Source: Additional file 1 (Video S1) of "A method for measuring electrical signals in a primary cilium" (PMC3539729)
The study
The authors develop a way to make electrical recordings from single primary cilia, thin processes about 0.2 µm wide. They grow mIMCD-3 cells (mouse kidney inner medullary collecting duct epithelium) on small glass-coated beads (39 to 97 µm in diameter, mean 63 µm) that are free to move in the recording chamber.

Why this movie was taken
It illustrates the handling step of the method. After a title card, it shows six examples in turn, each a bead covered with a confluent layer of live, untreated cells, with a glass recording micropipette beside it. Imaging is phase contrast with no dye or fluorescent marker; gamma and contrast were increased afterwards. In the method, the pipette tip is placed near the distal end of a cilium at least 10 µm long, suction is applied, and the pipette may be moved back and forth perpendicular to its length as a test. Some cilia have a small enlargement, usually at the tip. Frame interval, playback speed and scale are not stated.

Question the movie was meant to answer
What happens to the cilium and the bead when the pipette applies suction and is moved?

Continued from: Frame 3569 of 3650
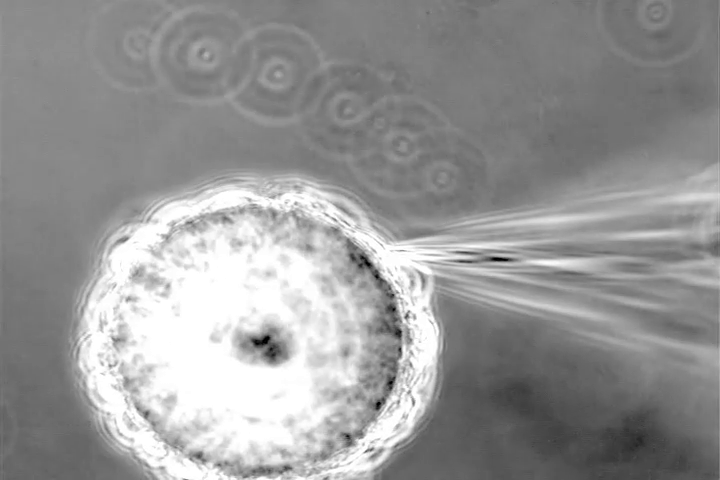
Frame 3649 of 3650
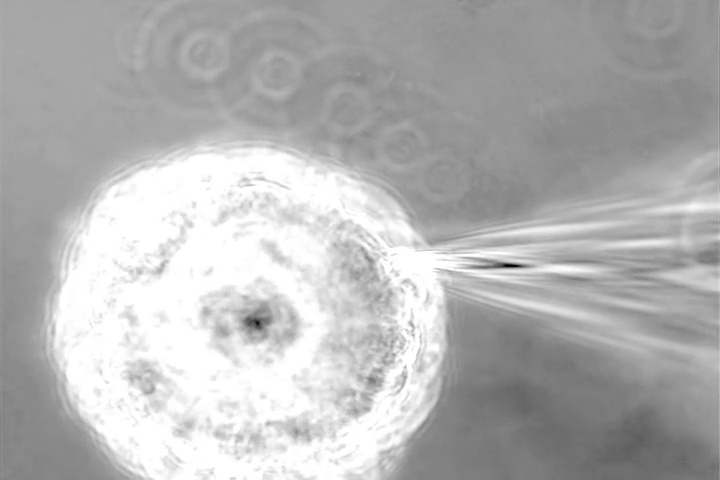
The rim cell probably keeps hold of the pipette while its height changes, so the bead may be tilting or hanging from that one cell. At first, tip and bead rim are fairly sharp together. The focus then passes to the bead's edge while the tip softens. Finally the tip sharpens again as the bead and background debris blur. Tip and bead equator therefore now lie at more different heights, as expected if the pipette was raised and the bead's weight resists through the attachment. Focus alone cannot prove that direction, or show whether the bead has left the floor.

No gap opens at the mouth, although the tip ends about 4 to 5 µm back along its axis, if the bead is average-sized. The broader, paler cell layer is defocus, not swelling, and shows no clear tear.

The movie ends without a release, so it supports tethering and towing of bead by cell. It cannot show whether this last hold is on the cilium or the cell surface.

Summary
Collecting-duct cells cover each bead as a continuous epithelium, and in all six examples a rim cell projects a thin primary cilium. Its axoneme is anchored by the basal body, so a pull on the shaft can pass into the cell and, through its adhesions, to the neighbours and bead. The interval is unstated, so times are frame numbers.

The first cilium, with a swollen tip, swung into the pipette and shortened; its bead began to follow while the shaft was still visible, then met the glass (361–817). The second, without obvious swelling, did the same, slanting and bowing as the tip moved (889–1353). The third was drawn in and its bead closed on a nearly stationary pipette (1417–1825), then rested. The fourth bent while slack, then towed its bead a little before contact, and the bead was partly dragged sideways (2161–2529). The fifth slanted with repeated sideways strokes over a still bead, which was later drawn to the tip (between 2529 and 3121). The sixth swung into the mouth and its bead was towed about 25 µm, if average-sized, and probably tilted (3121–3649). No release was seen.

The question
Largely answered for movement. Suction aligns the cilium with the mouth and appears to draw it in: all six shafts line up with the opening and shorten outside it. When the pipette moves sideways, a slack cilium slants or bends while the bead stays nearly still (1241, 2161, 2529–3121). Under probable tension the bead follows, in two cases with the shaft visibly spanning the gap (817, 2529) and once over a long tow without contact (3561). Every bead ends against the glass, the second, third and fifth with the tip nearly stationary, so the link probably shortens. Tethering through the cilium is the best explanation, but suction flow could contribute, and after contact the pipette may hold the cell surface instead. In later recordings from these cells, the cilium was excised into the pipette once a high-resistance seal had formed (PMC6422334). This movie shows neither excision, nor the cilium inside the glass, nor its intactness, nor a seal.

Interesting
1. The cilium bends along its shaft and turns near its base (817, 1241, 2161, 2529–3121), suggesting an elastic axoneme on a compliant basal anchorage. Under flow, primary cilia likewise show smooth bending, rigid rotation and kinking, implicating both axoneme and anchorage (PMC3555858). I am fairly confident of the bending, less of the pivot. High-speed imaging with axoneme and basal-body markers, under calibrated force, could separate shaft stiffness from anchorage stiffness.

2. A single cell apparently bears the towing load without visible epithelial tearing (2529, 3561). The basal body and junctions may share this load, though flow or direct membrane capture could relieve the cilium. My confidence is moderate. Test with a ciliary membrane marker, basal-body tracking and a calibrated pipette, comparing cells lacking cilia or with weakened junctions.

3. Unusually tall or rounded domes stand out on three beads (1417–1873, the fifth example, and 3121), possibly mitotic, extruding or blebbing cells, or merely cells seen side-on. My confidence is low. DNA, membrane and cilia markers in time-lapse would identify them and show whether they lack cilia, which matters when choosing cells to record.

